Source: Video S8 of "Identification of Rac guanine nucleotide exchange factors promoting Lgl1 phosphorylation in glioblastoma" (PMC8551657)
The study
The authors use CRISPR/Cas9 to knock out PREX1, a Rac activator responsive to PI 3-kinase signalling, in glioblastoma cells isolated from patients, and test what this does to Lgl1 phosphorylation, cell shape, movement and differentiation state.

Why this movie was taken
It is the plus-doxycycline half of a re-expression test. The cells are PriGO8A knockout clone 4, carrying a lentiviral doxycycline-inducible PREX1 construct (described as the Flag-tagged DHPH domain, which has the Rac exchange activity). Video S7 is the same line without doxycycline. Single panel, live phase contrast, no fluorescent marker, 10x objective, cells on laminin-coated dishes at 37 °C. Methods state one image per 10 min for 90 min, but the file has about 29 distinct frames, so the true interval and duration are unsure. Time on doxycycline before filming is not stated for this movie. No clock or scale bar in the frames.

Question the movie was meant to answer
What are the shape, edge activity and movement of knockout cells when PREX1 expression is induced, for comparison with uninduced cells?

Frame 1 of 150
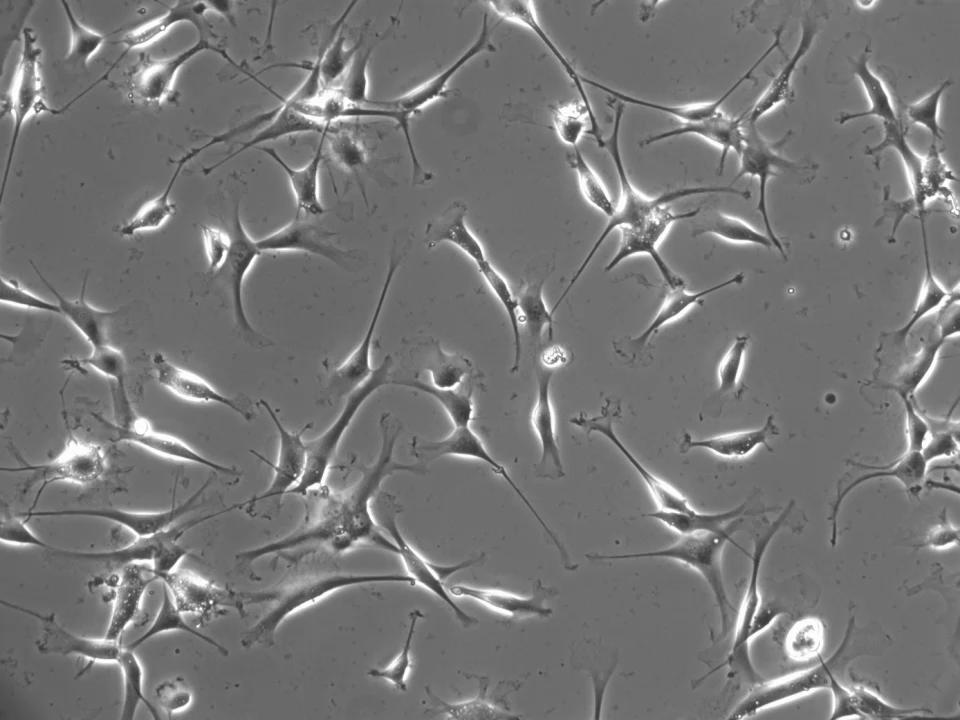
These are patient-derived glioblastoma cells crawling on laminin, and the experiment asks how they behave when a lost Rac activator is put back. In cells generally, PREX1 responds to PI 3-kinase signalling by loading Rac with GTP. Active Rac then drives branched actin assembly through WAVE and Arp2/3, pushing out lamellipodia, while integrins grip the laminin and myosin contraction pulls in the rear. These cells lack their own PREX1, and doxycycline should induce its DHPH domain, which carries the exchange activity without most of PREX1's regulatory regions. No marker reports expression, so cells may differ in how much they make.

The cells are already adherent and strongly polarised. Most are spindles or have several arms, with long, thin processes that often end in small ragged fans, probably sites of actin protrusion. Some cells also spread broad, thin lamellae, so protrusive structures are present at the start, though one frame cannot show whether they are advancing or whether PREX1 caused them. Many cells touch or overlap in loose clusters, while others stand alone. A few are rounded and phase-bright, so poorly spread; they could be dividing, detaching or dying. Edge turnover and net movement, and any effect of PREX1 against the uninduced movie, remain to be seen.

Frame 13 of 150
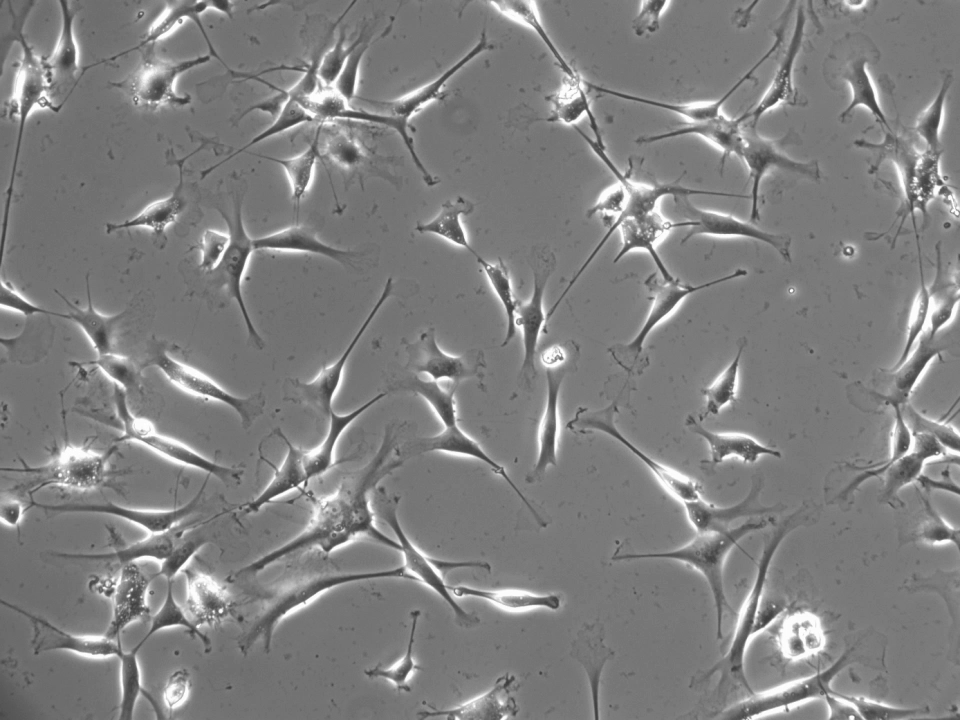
The cells' edges are remodelling faster than most of their bodies move, with some sites protruding as others retract. In the upper right, one cell keeps a broad, rounded lamella that was already faintly present at the start, the kind of sheet Rac-driven branched actin usually builds. Its side arm shortens and its body starts to advance behind that sheet, so this cell is beginning to crawl. At the right, a long curved process shortens early into a stubby fan, and the central cell's long thin tail is also drawn in, probably as adhesions release and myosin contracts.

A small isolated cell beside a bipolar neighbour first widens a ruffled front, then shifts its body that way, leaving a thin tail. The neighbour loses its symmetry, keeping a fan at one end and tapering at the other. So some fans seen at the start were active, but not all persist, and many cell bodies barely move. The rounded bright body at lower right, already lobed at the start, swells into three or four lobes with ragged fringes; a clump starting to spread, division or death-related blebbing could all explain it. Without the uninduced cells, none of this can be credited to PREX1.

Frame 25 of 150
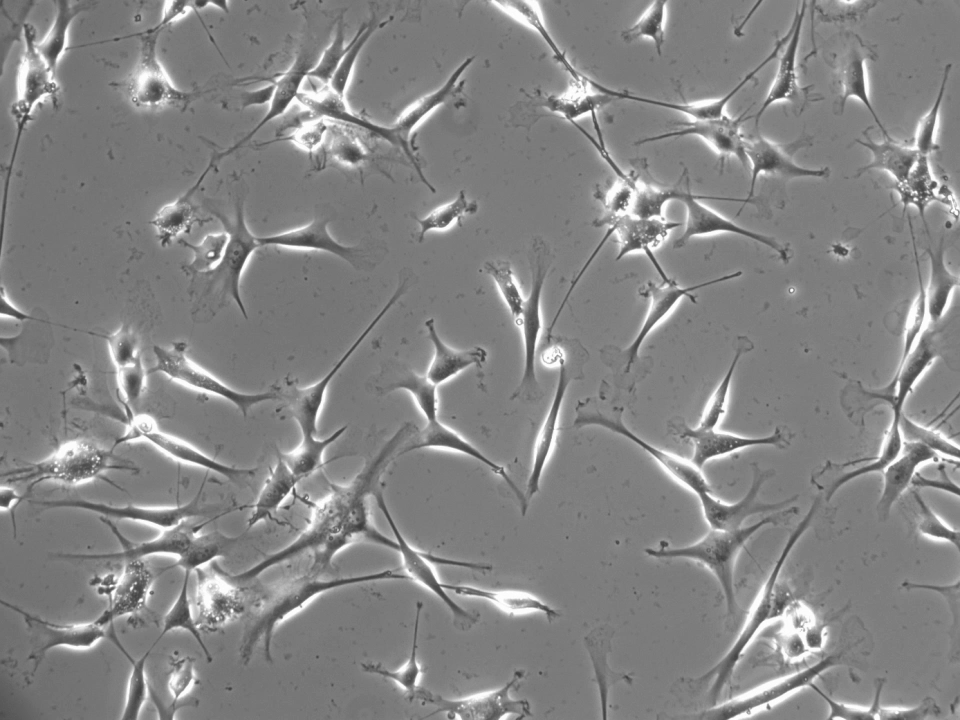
Contact and detachment are now reshaping these cells as much as free edge activity is. The small isolated cell closes the gap to its bipolar neighbour, and once they touch its former tail opens a small fan. The neighbour also keeps a ruffled edge at its far end. This could be contact-induced repolarisation, with Rac activity shifting away from the contact, but two cells cannot establish that. Elsewhere, a pair near the centre loses its thin link and both partners shorten, probably as adhesion fails under tension.

Retraction can be abrupt: one long arm in the lower-left cluster persists, then collapses to a stub, while its neighbour's long process gains a pale fan at its tip. Beneath the upper-left cluster a cell draws in its process and rounds against the group, later showing thin spikes. The upper-right cell keeps crawling: its lamella turns ragged at the rim, but the body follows it while a thin tail stretches behind, still held at a neighbour. The multilobed body now shows at least three round, dark-centred bodies with spread edges. That fits a clump of rounded cells re-spreading better than death-related blebbing; one cell dividing in two would not account for three.

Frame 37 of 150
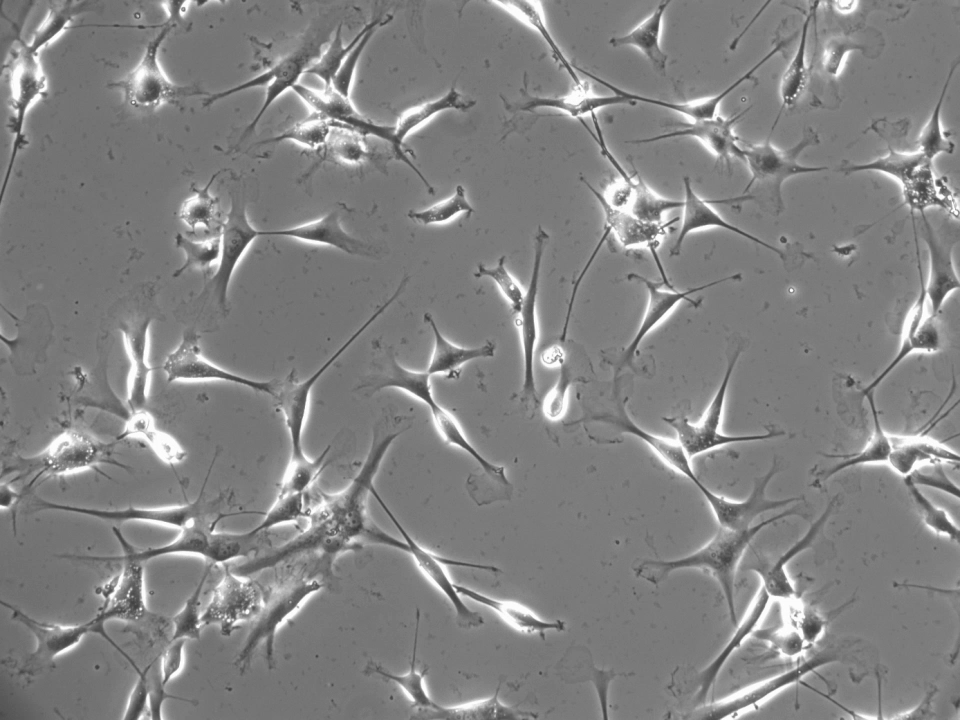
Rear retraction now outpaces spreading in several cells, and two spindles go far enough to shorten into compact, phase-bright bodies. The one beside the bright round body near the centre draws in its long tail progressively, leaving a teardrop with a small pale sheet at the opposite end. The one in the lower-left cluster keeps its length, then collapses abruptly. Adhesion release under myosin tension could explain both; mitotic rounding is also possible, and no division is visible yet.

In some cells, retraction accompanies protrusion. The upper-right cell completes a crawling cycle: its stretched tail lets go and is drawn in, leaving the body about two cell widths from where it began, with broad, thin lamellae around it. In the central trio, a process tip that lay beside the spindle's tail opens a fan as the two separate, perhaps because lost contact freed local Rac activity. The multilobed body at lower right opens into several flattening, dark-centred cells with fringed edges, so most of it was living cells re-spreading.

The pair that recently touched stays joined, but its outward fans have narrowed, which weakens the idea of lasting contact-induced repolarisation. The spiky round cell loses its link to the upper-left cluster and stays poorly spread. PREX1's contribution still needs the uninduced comparison.

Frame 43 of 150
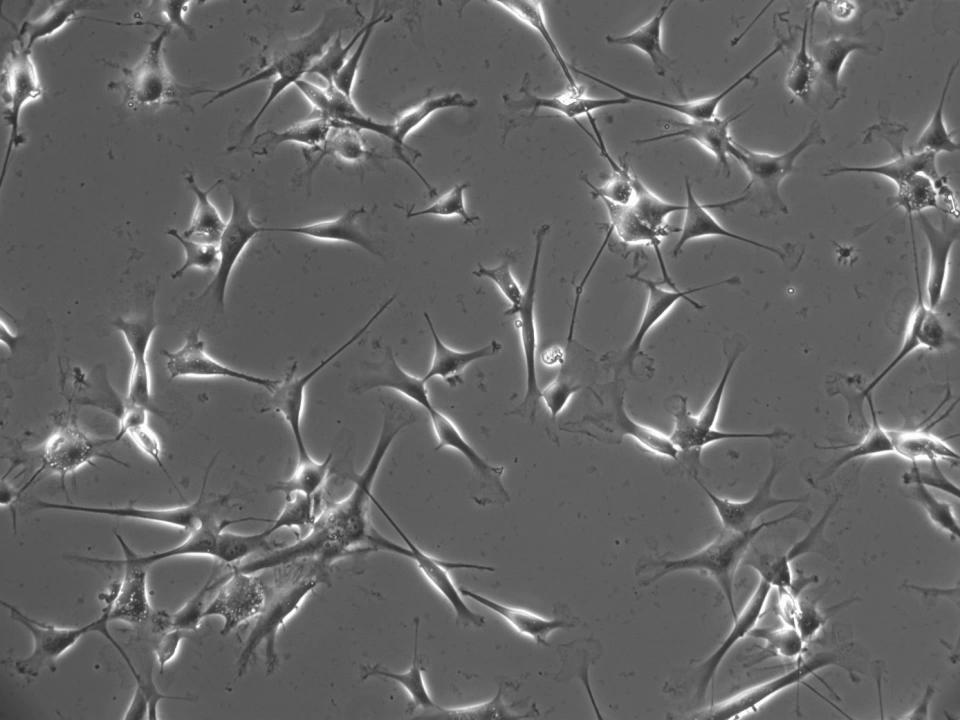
Several compact cells are re-spreading, so their earlier rounding was reversible contraction rather than commitment to death. The spiky round cell below the upper-left cluster, which I had described as staying poorly spread, becomes angular and sends out a forked process. The teardrop beside the bright round body near the centre flattens into an angular cell with a wider pale sheet. It has not split in two, which favours loss and regrowth of adhesion over mitotic rounding. Renewed Rac-driven actin assembly on laminin is a probable mechanism. Halos dim across the whole field at once, so I rely on outlines, not brightness.

Elsewhere, polarity shifts and links break. The long spindle at lower right loses its connection to the cell below and shortens against its star-shaped neighbour, probably as tension overcomes adhesion. In the central trio, the recently opened fan fades but stays in place, merging with a process that widens toward its tip, so this protrusion outlasts a single recording step. Most cell bodies have barely moved.

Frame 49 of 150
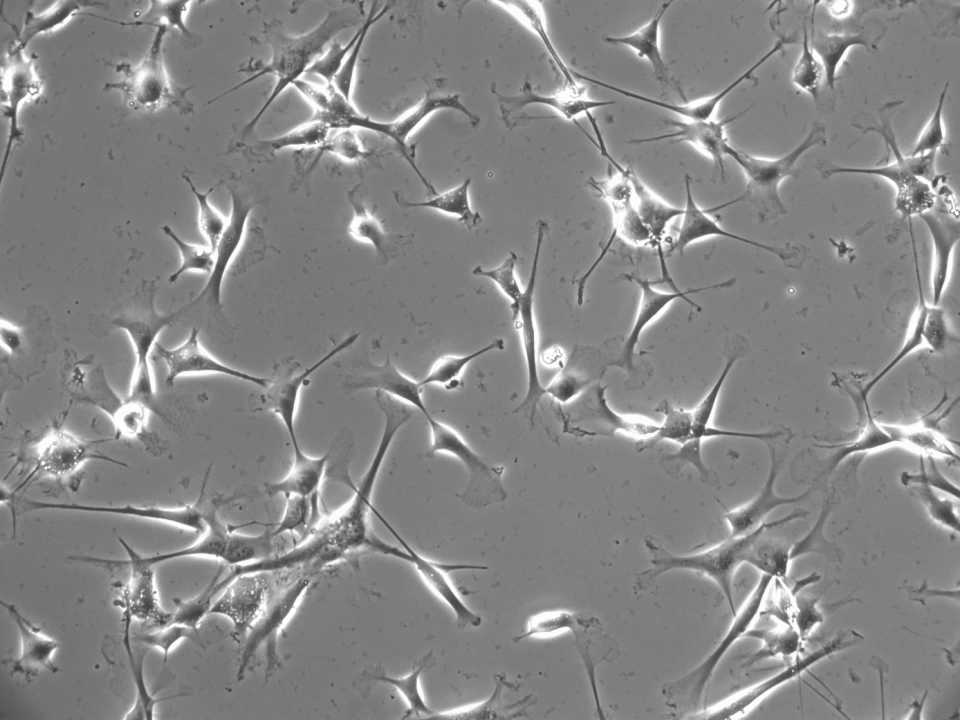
Tension is probably breaking several long cell-cell links, and the freed cells recoil and start protruding at new sites. The pair joined by a thin bridge below the upper-left cluster separates: one partner becomes compact and phase-bright with a ragged fan on its far side. The other loses its arm and gains thin lamellae along that flank and at its lower end, perhaps as Rac-driven protrusion is redistributed after release. The spindle off the lower-left cluster likewise drops its trailing process, shortens and shifts away from its old neighbour.

At left, a bright spindle withdraws its tail and rounds up beside a pale sheet; contraction or mitotic entry could explain this. Meanwhile a lower cell of the central group broadens its fan, so protrusion continues amid retraction.

All of this falls within one recording step, so the cells may have recoiled one after another rather than together. The field as a whole changes about as much as in neighbouring steps, so this is no special burst, and its speed cannot be attributed to PREX1.

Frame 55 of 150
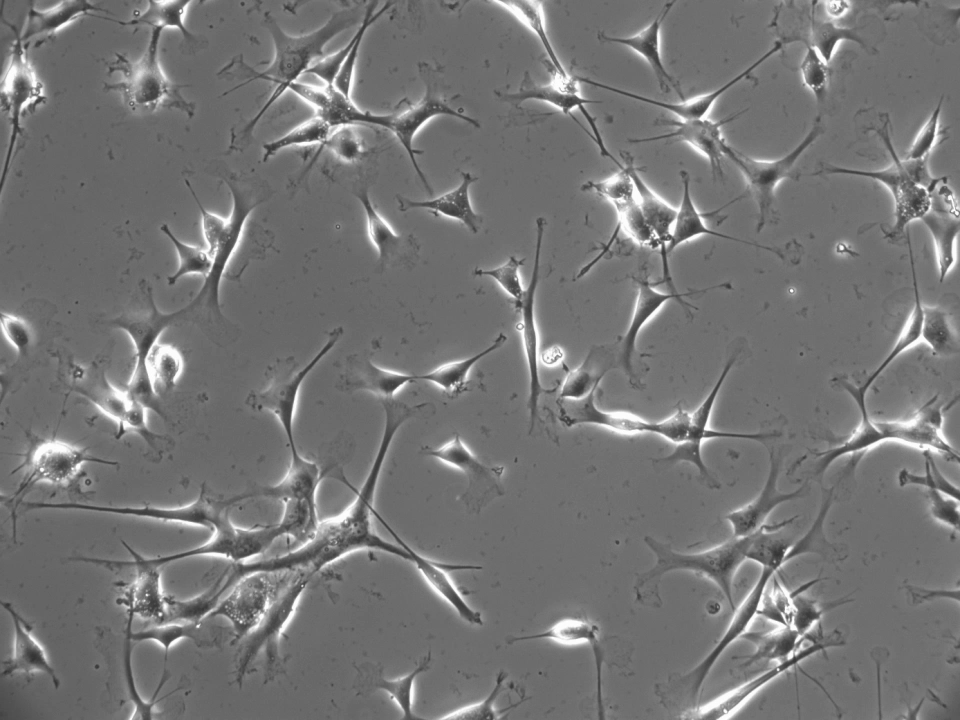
Contact loss and recoil still dominate, but freed cells differ in how far they contract. At left, the cell whose long tail reached a spindle to its right loses that link, and in its place a compact, phase-bright body sits against its left-hand neighbour. The tail probably released its adhesions and was pulled in by myosin; mitotic rounding cannot be excluded. In the central trio, the lower partner breaks away but stays spread with a pale fan, while the upper two remain joined by a thin bridge.

Other cells rebuild spread shapes. The compact cell below the upper-left cluster re-extends into a spindle with a fan at its lower end, and a cell in the upper-left cluster opens a lamella. The rounded cell at left flattens into a crowded group of bodies, leaving contraction or division unresolved.

These changes again fall within one recording step, so their order is unknown. Contraction and re-spreading coexist, but PREX1's role is untested here.

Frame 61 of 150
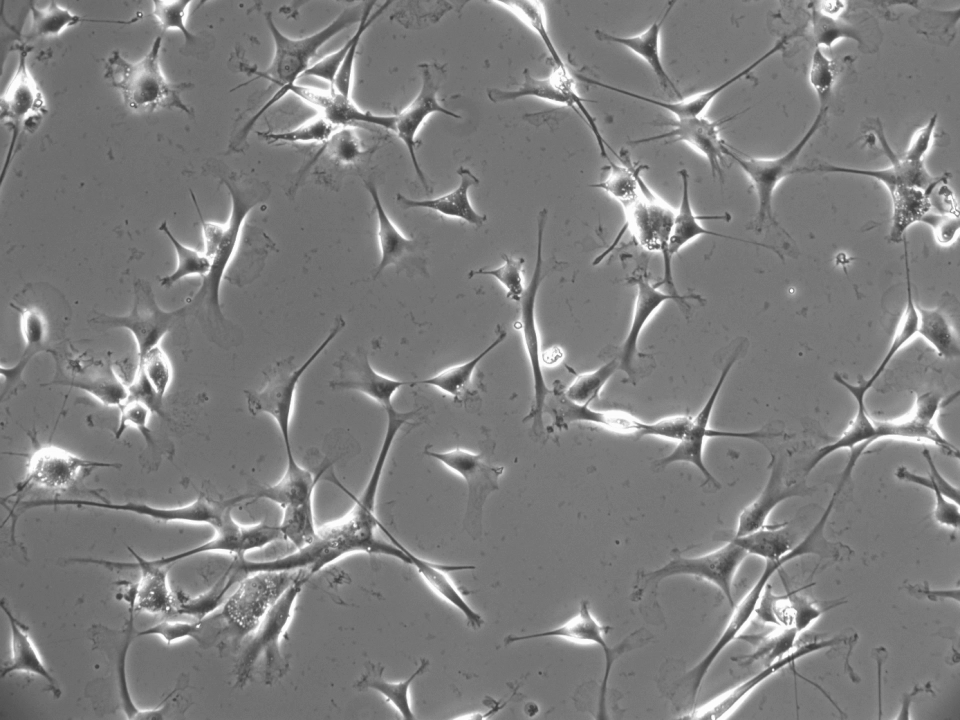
Re-spreading and new contacts now offset some of the earlier recoil. The compact body in the crowded left-hand group flattens into a short spindle without visibly splitting, which weakens the mitotic reading. The teardrop near the bottom also becomes angular and less phase-bright, and the isolated spindle below the upper-left cluster lengthens and keeps a pale fan at its lower end. Regrown integrin adhesions on laminin plus Rac-driven actin assembly would probably account for this.

Cells also rebuild their network. At lower right a long process now reaches the group above it, and the left partner of the thinly bridged pair sends an arm to the process tip below. At the left edge, a cell that was already partly in view crawls further in behind a broad, thin, rounded lamella, one of the clearer cases of a sheet leading a cell body.

Contraction continues locally: a cell at far right draws in its lower end and rounds up against its cluster. Such opposing behaviour suggests local control of adhesion and tension, whatever PREX1 contributes.

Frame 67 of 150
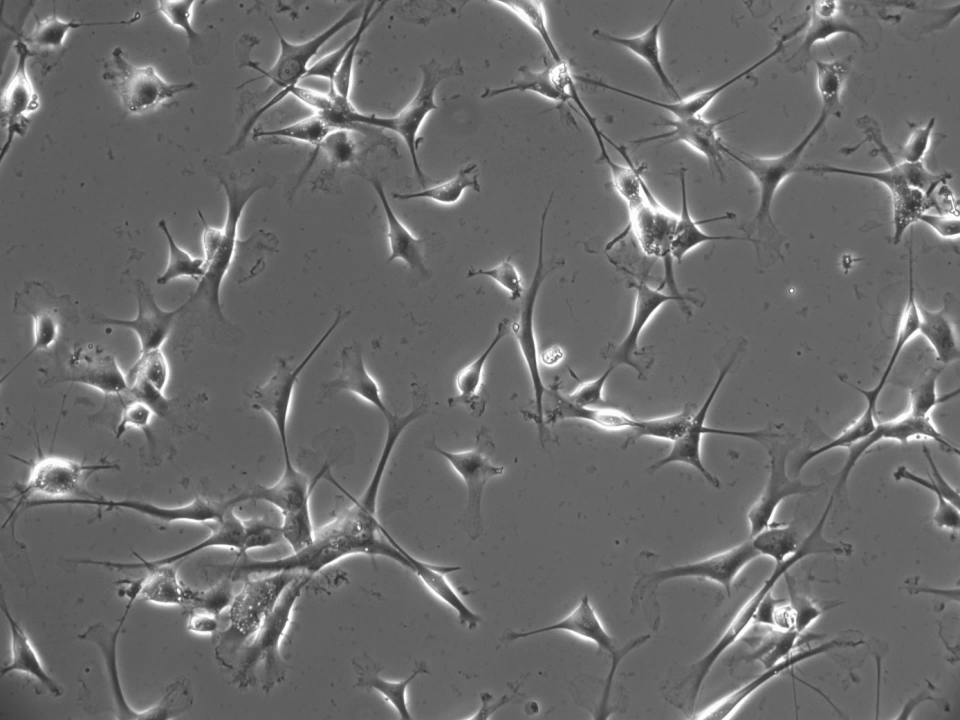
Broken contacts again trigger recoil and a new front. The thinly bridged pair separates: the right partner pulls its body toward its remaining process, becoming a phase-bright teardrop with a ragged fan at the freed end, while the left partner keeps its arm to the process tip below and fans out on its far side. Released tension could let myosin shorten the cell and Rac-driven actin reform at the free edge.

In the lower-left cluster, a small spindle loses its pointed end and rounds up against a neighbour, again through adhesion release or possibly mitotic entry. Meanwhile, the cell that rounded at far right flattens again without visibly splitting, favouring reversible contraction there.

Protrusion is just as changeable. The left-edge cell's broad lamella shrinks to a ragged sheet as its body shifts inward, trailing a thin tail, whereas a lower-right cell widens its fan toward the star-shaped cell's process. Most bodies still move little, and PREX1's share remains untested.

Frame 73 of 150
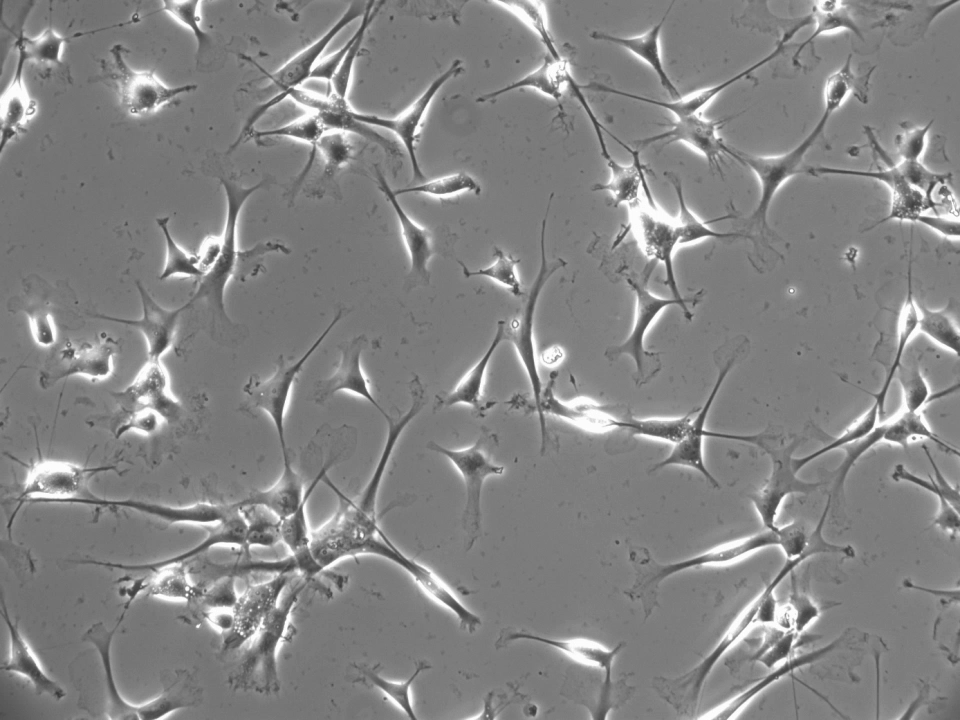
Adhesion loss and re-spreading continue side by side, and several sheets seen as active fronts do not last. The phase-bright teardrop freed from its bridge flattens into an angular cell with a wider ragged base, probably by rebuilding integrin adhesions with Rac-driven actin. Below the bright right-hand cluster, the bridge between the branched cell hanging there and the small angular cell beneath it breaks: the upper keeps ragged fans at its free end, while the lower draws in against the bright spindle.

Other cells narrow along one axis. The triangular cell near the bottom loses its upper apex and becomes a spindle, and the lower-right cell loses its side spur while its wide curved front shrinks to a ragged fan. At the left edge, the cell that had crawled inward drops its tail and becomes compact with little lamella, so its advance stalls as its leading sheet fades. Myosin contraction after adhesion release is likely; mitotic entry is possible in the compact cell. These changes share one recording step, so their order and speed stay unknown.

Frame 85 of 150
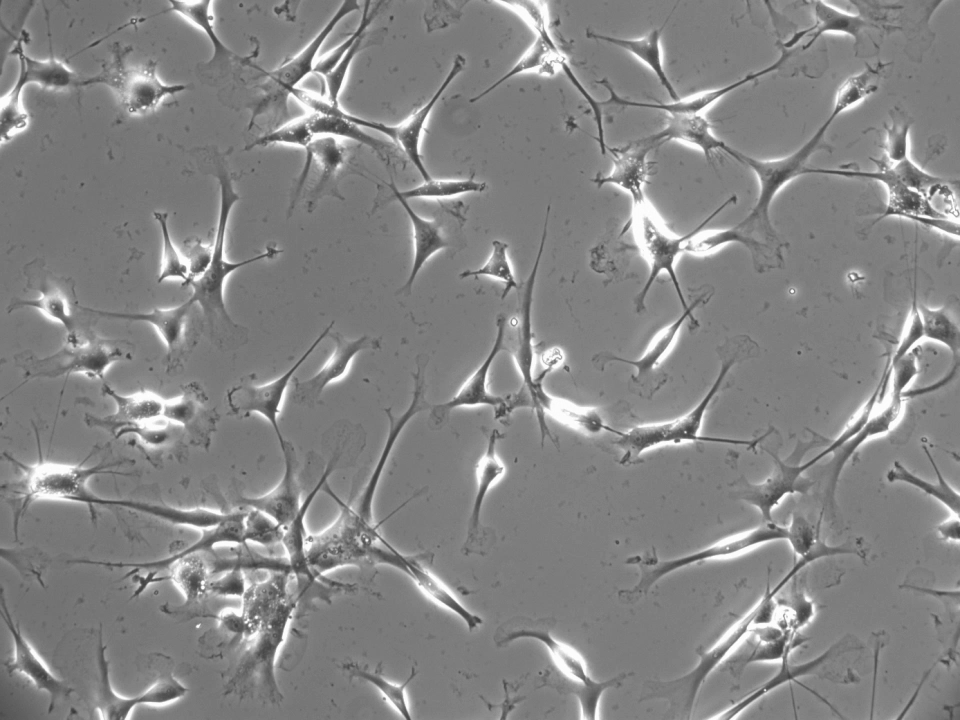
The cells keep trading side arms for a single long axis, as adhesions fail and tension shortens them. The cell below the bright right-hand cluster first turns its side arm into a pale fan. It then loses its link to the cluster and becomes a slim, phase-bright spindle that keeps the fan. The T-shaped central cell likewise holds its shape, then abruptly drops its arms and bulges into a bright spindle. The star-shaped cell at lower right draws in its lower points sooner. Myosin contraction after integrin release would fit; Rac activity limited to the remaining ends is a guess.

The compact cell at the left edge rounds fully, then re-spreads with several processes and no evident second daughter, so the mitotic entry I suggested now looks less likely. Meanwhile, a cell at the upper edge sends a long arm and lamella to the upper-left cluster, so long-range outgrowth continues. PREX1's share remains untested.

